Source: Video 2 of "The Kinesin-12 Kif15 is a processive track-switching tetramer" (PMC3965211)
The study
The authors purify full-length human Kif15, a kinesin-12 motor of the mitotic spindle, from insect cells and study in vitro how it interacts with microtubules. No cells are present in this movie.

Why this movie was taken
It belongs to the single-molecule TIRF microscopy experiments, and shows a place where microtubules cross. GMP-CPP-stabilised microtubules are fixed to the glass by antibodies. They are polarity-marked: the seed is red and the extension yellow, so the two ends of a microtubule can be told apart. Kif15 tagged with eGFP is cyan (1-10 nM, with 2 mM ATP, 25 °C). A cyan arrowhead marks the motor to follow. According to the methods, microtubule positions were taken as single images before and after filming, and the motor channel was recorded at 2 frames per second. One panel; the printed clock runs from 0.5 to 58.0 s. Scale bar 5 µm.

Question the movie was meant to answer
How does a single Kif15 motor behave on microtubules that cross each other?

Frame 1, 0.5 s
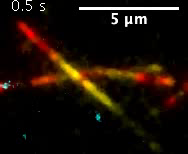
This is a reduced transport system: purified Kif15, ATP and stabilised microtubule tracks fixed to glass, with no other spindle proteins. Kinesin motor domains generally use ATP hydrolysis to step along the tubulin lattice, mostly toward the plus end, and a motor that keeps at least one head bound can take many steps before detaching. In the spindle, Kif15 works among densely packed microtubules, so it regularly meets other tracks. The crossing here tests whether a single motor stops, falls off, passes through or changes track, and which polarity it then follows.

One microtubule runs obliquely across a second, with its seed at one end and a long extension leading through the crossing; its plus end is probably at the far end of that extension. The second track has alternating seed and extension segments, so it may be several microtubules joined or overlapping, and its polarity is harder to read. The tracks come from still images, so only the motor signal carries dynamics.

At 0.5 s no Kif15 is evident at the crossing. One eGFP spot sits on a neighbouring seed segment beyond the second track's end, while two others lie off any visible microtubule, probably stuck to the glass. No motor is marked yet, and one frame cannot show movement.

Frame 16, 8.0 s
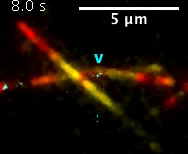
A Kif15 motor has landed on the second track and begun carrying itself toward the crossing. The marked eGFP spot appears between 0.5 and 1.5 s, about 1.7 µm from the crossing, and hardly shifts until about 5.5 s. It then moves roughly 0.5 µm along the track by 8.0 s, about 0.2 µm/s, leaving about 1.2 µm to go.

A steady run in one direction fits ATP-driven stepping better than diffusion, though this stretch is too short to exclude diffusion. The motor probably spent the first seconds bound but not stepping productively, held by an obstacle, a partly inhibited state or a second microtubule-binding site; the movie cannot separate these. If it walks toward the plus end, the plus end of the microtubule carrying it lies in the direction of the crossing, a useful clue for this ambiguous track.

Fainter eGFP flickers from about 2 s on the oblique microtubule just to the seed side of the crossing, and on the second track ahead of the motor, so other Kif15 may already bind there briefly, though some of this signal is close to noise. The nearer off-track spot flickers without travelling, supporting the idea that it is stuck to glass.

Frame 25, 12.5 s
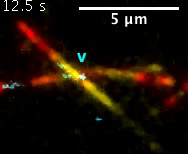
The marked Kif15 motor keeps walking toward the crossing and is now about 0.4 µm short of it, still on its original track. From 8.0 to 12.5 s it advances about 0.8 µm along the second track without a clear reversal, averaging about 0.18 µm/s. This longer one-way run makes diffusion alone unlikely and supports ATP-driven stepping. If Kif15 takes the 8 nm steps known from other kinesins, that is about 20 steps per second, roughly 100 net steps without letting go.

The motor is not slowing as it nears the other microtubule; if anything, it moves slightly faster over the last second. The remaining gap to the oblique lattice, about 0.3 µm at its nearest, is probably too wide for one molecule to bridge, so both heads most likely still work on the second track. On arrival it could keep going, pause bound to both microtubules, or switch.

Fainter eGFP signal beyond the crossing strengthens from 10.5 s and lies on both tracks by 12.5 s. Weak signal has flickered near there since about 2 s, so other motors are probably binding at the same few places. The off-track spot flickers in place, as expected for eGFP stuck to glass.

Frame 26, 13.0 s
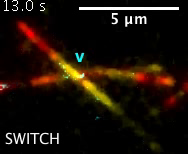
The Kif15 motor is still walking the last few tenths of a micrometre to the crossing as the authors first mark this stage "SWITCH". The transfer itself is not visible yet: the eGFP spot shifts by less than 0.1 µm in 0.5 s, stays on the line of the second track and lies about 0.3 µm short of the oblique one. What the frames do show is a motor that remains bound as it closes on the other microtubule.

A switch without falling off probably requires the motor to grip the new lattice before releasing the old one. Extra motor domains in an oligomer, or a separate microtubule-binding site, could provide that second grip; Kif15 has been described both as a dimer and as a tetramer, and a second, ATP-independent microtubule-binding site in its stalk has been reported (PMC5405935). Rapid release and rebinding would look the same at 2 frames per second.

The proof will be its exit path. Travel along the oblique microtubule would confirm a switch, and movement away from its seed would fit plus-end-directed walking. The fainter signals just beyond the crossing persist without clear directed movement.

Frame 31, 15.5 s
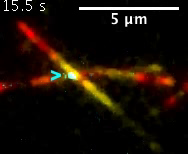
The Kif15 motor reaches the intersection, stays bound and slows there, so both lattices are now within its reach. It covers the last 0.3 µm by about 14.0 s, is nearly still until 14.5 s, then creeps about 0.15 µm past the crossing by 15.5 s, near 0.1 µm/s. This drag probably reflects heads or a second binding site holding both microtubules at once, or the upper microtubule acting as an obstacle.

Beyond the crossing the spot leans toward the oblique microtubule, on its seed side: by 15.5 s it lies about 0.05 µm from that lattice and 0.1 µm from its old one. The difference is close to localisation error, so this is at most the start of the transfer the authors label "SWITCH" from 13.0 to 15.0 s.

The motor's eGFP is nearly twice as bright and more compact from 14.0 s. A second Kif15 joining it is possible, as is lying closer to the glass or in brighter illumination. A fainter signal sits from 13.5 s on the second track, about 0.8 µm behind the motor, without travelling, so it is probably another Kif15 bound there.

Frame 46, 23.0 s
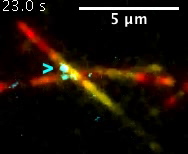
The Kif15 motor switches onto the oblique microtubule and carries itself toward the seed. From the crossing the eGFP spot follows that lattice in small shifts without visible reversal: it is about 0.25 µm off its old track by 17.5 s and about 0.9 µm from the crossing by 21.0 s. Between 16.5 and 20.5 s it averages about 0.18 µm/s, the pace of its approach. At 18.0 s it is faint, but its positions before and after lie on the same path, which makes detachment and a new landing unlikely.

The direction is against my plus-end prediction if the far end of the extension is plus. Such a long one-way move is hard to get from diffusion alone. The motor may be stepping toward the minus end, or moving through a weakly bound mode that happens to run one way; a misread polarity is also possible. Human Kif15 is generally described as plus-end-directed (PMC5405935).

Near 21 s the motor stops for about a second, close to where faint eGFP has flickered before, so another bound Kif15 may block it. By 23.0 s it has turned and moved back about 0.2 µm. Other Kif15 stays in place, beside the crossing, where signal strengthens by 23.0 s, and on the second track behind it.

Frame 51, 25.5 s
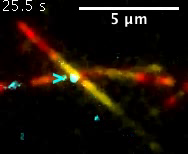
The Kif15 motor completes its reversal and carries itself back to the crossing, now moving away from the oblique microtubule's seed. It creeps only about 0.1 µm until 24.0 s, then covers roughly 0.6 µm by 25.5 s, about 0.4 µm/s and faster than its approach on the second track. The slow start followed by a one-way run looks like a motor re-engaging productive ATP-driven stepping.

This direction fits plus-end-directed walking along the extension. The same spot has now moved steadily both ways along one lattice, so a simple model of one motor pair stepping one way does not explain it. At its farthest from the crossing it was more than 0.6 µm from the second track, too far for one molecule to stay tied to both, so a tether to the old microtubule probably did not pull it back. A change between stepping and a weakly bound state, or between motor pairs of an oligomer, would be possible causes.

The second eGFP spot weakens and stays behind, though its signal overlaps the motor's at 24.0–24.5 s, so the two could be confused there. Back at the crossing, the motor can again reach both tracks; continued travel down the extension would show that it keeps the new lattice.

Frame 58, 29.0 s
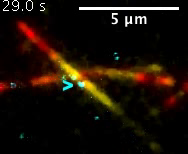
The Kif15 motor pauses at the intersection for about 2 s, then leaves along the oblique microtubule's extension, away from its seed. The eGFP spot barely shifts until 27.5 s, then moves about 0.4 µm by 29.0 s, near 0.3 µm/s and without visible reversal. Faced with both lattices a second time, it stays on the oblique one and diverges from the second track, so the earlier switch holds. The direction fits walking toward the likely plus end, although a run this short does not yet exclude diffusion.

During the pause, the motor was probably gripping both lattices, perhaps through heads on one and a second binding site on the other, until the heads engaged productively and the old grip let go.

The signal stretches at 28.0 s, and by 28.5–29.0 s weaker eGFP remains at the crossing while the leading spot is dimmer. This suggests that another Kif15 had overlapped with it and stayed behind, so which molecule moved on is slightly uncertain.

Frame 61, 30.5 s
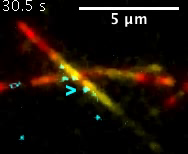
The Kif15 motor continues along the oblique microtubule's extension, farther from the seed, which strengthens the case for a completed track switch. Its eGFP spot advances about 0.35 µm in 1.5 s, near 0.24 µm/s and similar to its pace on leaving the crossing. It is now more than 0.5 µm from the second track, probably too far for one molecule to hold both, so its grip on the old lattice has most likely been released. The direction still fits plus-end-directed stepping.

The motor almost disappears at 29.5 s and is only weakly visible at 30.0 s, so its identity rests on position. Glass-stuck spots also brighten by 30.5 s, but they have not flickered in step before, so eGFP blinking near the detection limit is more likely than a shared imaging fluctuation. Replacement by another motor is not excluded.

Other Kif15 signals stay at the crossing and beside it on both tracks without travelling, supporting the earlier idea that a second motor stayed behind. Faint signal ahead on the extension may be another motor landing, or noise.

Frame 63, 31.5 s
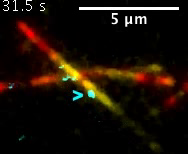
The Kif15 motor keeps walking along the oblique microtubule's extension, away from its seed, so the switch has become a sustained run on the new track. Its eGFP spot advances about 0.35 µm in 1 s, with the larger share after 31.0 s. Since leaving the crossing after 27.5 s it has covered roughly 1.1 µm in 4 s, near 0.28 µm/s, without a visible reversal. A one-way run this long makes diffusion alone unlikely and supports ATP-driven, probably plus-end-directed stepping. The motor is now about 1.1 µm past the crossing, too far to hold the old lattice.

The motor is brighter and more compact by 31.5 s, while the faint signal ahead of it disappears. That signal could be a second Kif15 that detached or went dark, one that the motor is catching up with, or noise. The glass-stuck spots flicker independently of one another, as expected for blinking eGFP. Signals at the crossing still do not travel.

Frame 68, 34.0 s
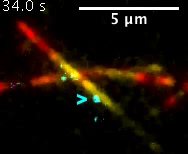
The Kif15 motor stays on the oblique microtubule and keeps moving away from its seed, but it slows before recovering. It creeps only about 0.15 µm between 31.5 and 33.0 s, near 0.1 µm/s, then covers about 0.2 µm in the next second, closer to its earlier pace. The motor is now about 1.5 µm past the crossing, so a grip on the second track cannot explain this slowdown. It slows where faint eGFP lay ahead of it at 30.5–31.0 s, so another Kif15 bound to the lattice may have been in its way. A lattice defect, an antibody holding the microtubule, or brief loss of coordination between the heads would also fit. Even with the lag, the lack of visible backtracking favours stepping over free diffusion.

The motor's eGFP is brightest at 32.0 s, weak at 32.5 s and partly restored by 34.0 s, which fits blinking better than permanent loss of a partner.

The Kif15 signals near the crossing persist without travelling. The nearer glass-stuck spot comes back at 33.5 s in its old place, again as expected for blinking.

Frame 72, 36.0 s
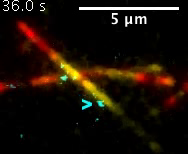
The Kif15 motor keeps moving along the oblique microtubule's extension, away from its seed, but its advance is uneven and the recovery I noted at 34.0 s did not hold. It creeps only about 0.15 µm by 35.5 s, near 0.1 µm/s, then covers about as much again in the next half-second. Now roughly 1.8 µm past the crossing, the motor is slowing with no second track in reach, so slow phases need not mean bridging. They probably reflect intermittent stepping or local obstacles, although single half-second shifts lie close to localisation error.

The lack of visible backtracking over this run still favours plus-end-directed stepping. The motor's path lies about 0.3 µm to one side of the lattice here, farther than a single motor should reach. Near the crossing the two agree within about 0.05 µm, so a uniform offset between channels does not explain it and placements at the crossing hold; either the microtubule beyond the crossing swung after its still image was taken, or the channels are slightly distorted.

The motor's eGFP peaks at 34.5 s, then weakens. Signals near the crossing fluctuate without travelling, and the off-track spot vanishes and returns in place, as expected for blinking eGFP stuck to glass.

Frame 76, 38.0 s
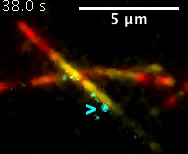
The Kif15 motor keeps walking along the oblique microtubule's extension, away from its seed, now without an obvious long stall. Its eGFP spot advances about 0.3 µm in 2 s, near 0.15 µm/s, through small forward shifts and no visible reversal. The motor is now about 2.1 µm past the crossing, and its pace resembles the approach on the second track, so the switch has apparently not left it permanently impaired. Steady progress over this distance continues to favour ATP-driven, probably plus-end-directed stepping over diffusion.

Other Kif15 signals at the crossing strengthen at 37.0–37.5 s and weaken sharply by 38.0 s, which could reflect brief binding, unbinding or blinking. As they weaken, a separate spot appears on the extension about 0.8 µm behind the marked motor. A motor walking from the crossing would have needed about 2.5 µm/s, roughly tenfold faster than the marked one. The spot lies where faint signal lay ahead of the marked motor at 30.5–31.0 s, so a Kif15 binding again at a favoured site, or one that stayed bound and went dark, is more probable.

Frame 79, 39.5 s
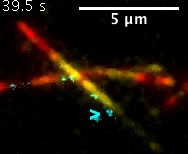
The Kif15 motor continues stepping along the oblique microtubule's extension, away from its seed, with its pace recovering after a brief pause. The marked eGFP spot barely moves until 38.5 s, then advances about 0.3 µm by 39.5 s, with the larger share before 39.0 s. This averages about 0.2 µm/s, slightly faster than the previous interval. The motor is now about 2.3 µm past the crossing with no visible reversal, so stop-and-go walking, probably plus-end-directed, still explains its path better than diffusion. It has reached the stretch where the extension becomes dimmer, perhaps because labelled tubulin is sparser or an overlapping microtubule ends there, and so far this has not stopped it.

The trailing Kif15 signal disappears at 39.0 s and returns within about 0.1 µm of its 38.0 s position, while the marked motor draws ahead. Blinking or rebinding would explain this, and the lack of a run supports landing from solution. Signals at the crossing and near the second track's far seed flicker without sustained travel.

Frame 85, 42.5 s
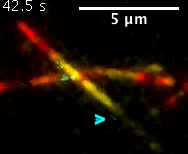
The Kif15 motor pauses for about a second, then resumes moving along the oblique microtubule's extension, away from its seed. The marked eGFP spot is essentially still until 40.5 s and advances about 0.2 µm by 41.5 s. It then almost vanishes, leaving faint signal at 42.5 s roughly 0.1 µm farther on. If that signal is the same motor, it averaged about 0.1 µm/s and is now some 2.6 µm past the crossing. A pause followed by forward movement again fits intermittent stepping, with no clear backtracking.

The fading could be blinking, as at 29.5 s, or partial bleaching. Detachment is also possible, so the next frames must show whether the motor returns on the same path.

The trailing Kif15 signal fades and reappears near its old position until 41.5 s, then is lost, which suggests a motor bound without walking. Signals at the crossing persist, though weaker by 42.5 s, and make no sustained run.

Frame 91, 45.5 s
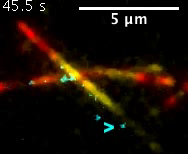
The Kif15 motor is still on the oblique microtubule and keeps stepping away from its seed, so the fading at 42.5 s was more probably eGFP blinking than detachment. The marked spot returns on the same path at 43.0 s, slows between 44.0 and 44.5 s, nearly vanishes at 45.0 s, and reappears about 0.2 µm ahead. Overall it advances about 0.6 µm in 3 s, near 0.2 µm/s, reaching roughly 3.4 µm past the crossing without clear backtracking. Replacement by another motor during the dark frame is possible, but the continuous path makes it less likely.

Other Kif15 stays at the crossing and just beside it, brightening without travelling away. Motors may be held there by gripping both lattices, unlike the marked one, which escaped. Near the second track's far seed end two signals alternate: one flickers in an old place on the neighbouring seed, and another, seen at 43.5 s and again at 45.5 s, lies about 0.25 µm closer to the crossing the second time. That would fit a dim motor moving at about the marked motor's pace, though two sightings are not enough to show it. An off-track spot blinks in place, as expected for motor stuck to glass.

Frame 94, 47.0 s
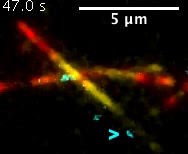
The Kif15 motor keeps walking along the oblique microtubule's extension, away from its seed, in one of its faster stretches since leaving the crossing. Its eGFP spot advances about 0.5 µm in 1.5 s, near 0.35 µm/s, with a step forward by 46.0 s, almost none by 46.5 s and the largest shift by 47.0 s. The motor is now roughly 3.9 µm past the crossing, averaging about 0.2 µm/s since 27.5 s without clear backtracking. Diffusion would be unlikely to sustain this, so ATP-driven, probably plus-end-directed stepping remains the best reading. The motor continues past the bright part of the extension, beside the faint stretch, so the dimmer lattice still supports walking.

The motor's eGFP weakens mid-interval and recovers on the same path, again favouring blinking over detachment. The glass-stuck spot likewise vanishes at 46.5 s and returns in place. Kif15 at the crossing stays bound without travelling, while the signal at the second track's far seed end is barely visible after 45.5 s, which suggests unbinding or blinking there.

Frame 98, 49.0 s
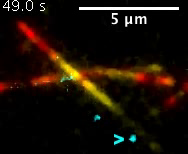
The Kif15 motor pauses for about a second, then resumes walking away from the oblique microtubule's seed. Its eGFP spot makes no net progress by 48.0 s, and the small backward shift at 47.5 s is within localisation error. It then advances about 0.3 µm by 49.0 s, near 0.3 µm/s, reaching roughly 4.2 µm past the crossing. Resuming in the same direction again favours intermittent, probably plus-end-directed stepping over diffusion. The eGFP stays visible through the pause, so the motor most likely remained bound while stalled.

The gap between the path and the faint stretch has widened to roughly 0.4–0.5 µm. A loosely held microtubule end that swung after its still image was taken could explain this, as could channel distortion that varies across the field.

Kif15 at the crossing dims at 48.0 s, returns as two foci, then weakens without travelling, consistent with blinking or brief exchange of motors there. On the second track's seed segment a faint spot shows at 48.0–48.5 s, about 0.3 µm nearer the crossing than the signal at 45.5 s. A dim second Kif15 may be walking toward the crossing there.

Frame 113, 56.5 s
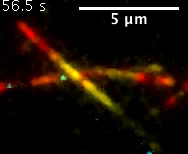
The Kif15 motor extends its run on the oblique microtubule to roughly 5 µm past the crossing, so the switch was followed by sustained transport on the new lattice. The eGFP spot moves away from the seed by about 0.85 µm between 49.0 and 52.5 s, near 0.24 µm/s, without clear backtracking. This continues to favour ATP-driven, probably plus-end-directed stepping over diffusion.

By 54.0 s the motor reaches the edge of the field, is not visible at 55.5 s, and reappears at 56.5 s in nearly the same place. It may be stalling or dwelling near the microtubule's end, with its eGFP blinking, but the spot is cut off by the frame, so later movement, detachment or replacement cannot be separated.

A second Kif15 probably walks along the second track's seed segment toward the crossing, opposite to the marked motor's approach. Faint sightings since 43.5 s line up on one path near 0.15 µm/s, the signal is brightest at 50.5 s about 1.5 µm short of the crossing, then spreads and is lost by 52.0 s. If so, the second track contains microtubules of opposite polarity. Closer in, one signal stays beside the crossing without travelling while the one at the crossing itself weakens; these motors probably bind without stepping productively.

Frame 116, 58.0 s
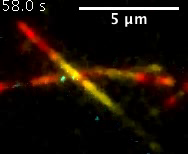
The marked Kif15 motor makes no measurable further progress: its eGFP spot stays at the field edge through 57.5 s and is only a trace at 58.0 s. It may be dwelling near the microtubule's end, blinking, detaching or leaving view; the cropped spot cannot separate these.

Near the crossing, one Kif15 signal stays in place beside it, and another strengthens slightly at the intersection by 57.5 s, then weakens. Signal also lights up at 57.0 s on the extension near the seed, about 0.8 µm from the crossing. It has flickered at that place through much of the movie, so this is probably repeated binding or blinking at a fixed site, not a motor travelling between sites.

Across the movie, the marked motor approaches on one track, switches at the crossing onto the other and moves about 0.9 µm toward its seed, then turns back, pauses at the crossing and travels about 5 µm along the extension, probably toward the plus end. This supports track switching without evident detachment, probably through simultaneous grip on both lattices, though fading and overlapping signals leave molecular identity slightly uncertain.

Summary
Purified Kif15 binds microtubules and uses ATP to step along them. No other spindle protein is present, so the behaviour at the crossing comes from the motor and its tracks.

The marked motor appears on the second track by 1.5 s, hardly moves until about 5.5 s, then walks to the crossing at roughly 0.2 µm/s. It arrives near 13.5–14.0 s, while the authors show "SWITCH" (13.0–15.0 s), and slows. It then moves onto the oblique microtubule and runs steadily toward the seed, reaching about 0.9 µm from the crossing by 21.0 s at up to 0.18 µm/s. It stops for about a second, turns, returns to the crossing by 25.5 s and pauses for about 2 s.

After 27.5 s the motor runs about 5 µm along the extension, away from the seed, averaging near 0.2 µm/s with pauses and blinking but no clear reversal. It reaches the field edge by 54.0 s and is only a trace at 58.0 s. Other Kif15 signals stay near the crossing, and one dim motor probably walks along the second track toward it (43.5–51.0 s).

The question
A single Kif15 motor can apparently move from one microtubule to another at a crossing without evident detachment, then keep moving on the new track. It first goes toward the seed, against the expected plus-end direction, and only after turning back makes its lasting run, probably toward the plus end.

The movie answers this well for one motor. The approach (5.5–14.0 s), the path along the oblique lattice (16.5–25.5 s) and the long run (27.5–54.0 s) are continuous. Doubt about identity remains: the signal is faint at 18.0 s, a second spot overlaps at 24.0–24.5 s, and the signal splits at 28.0–29.0 s. One example cannot show how often motors switch.

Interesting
1. The motor moves steadily toward the seed, then reverses (14.5–25.5 s). It goes up to 0.7 µm from the old track, so a tether to both tracks is unlikely. Stepping toward the minus end or a weakly bound mode could cause it. The reversal is fairly sure if the spot is one molecule; its cause is a guess. Faster imaging with sparse labelling, slowly hydrolysed ATP analogues and tail-deleted Kif15 would help separate these.

2. Other Kif15 signals persist at and beside the crossing (for example 34.0 and 45.5 s) while the marked motor leaves. Crossings may trap motors that grip both lattices. Retention of signal is clear, but exchange, blinking or surface sticking could explain it. Dwell times at crossings, on single tracks and on bare glass should be compared.

3. The motor slows far from the crossing (31.5–33.0 and 34.0–35.5 s), so slow phases do not require two tracks. The first lies where another faint Kif15 signal flickers, so bound motors may be obstacles; lattice defects, antibodies or intermittent stepping are also possible. I am moderately sure. Following many motors over the same track would show whether pauses recur at fixed sites.

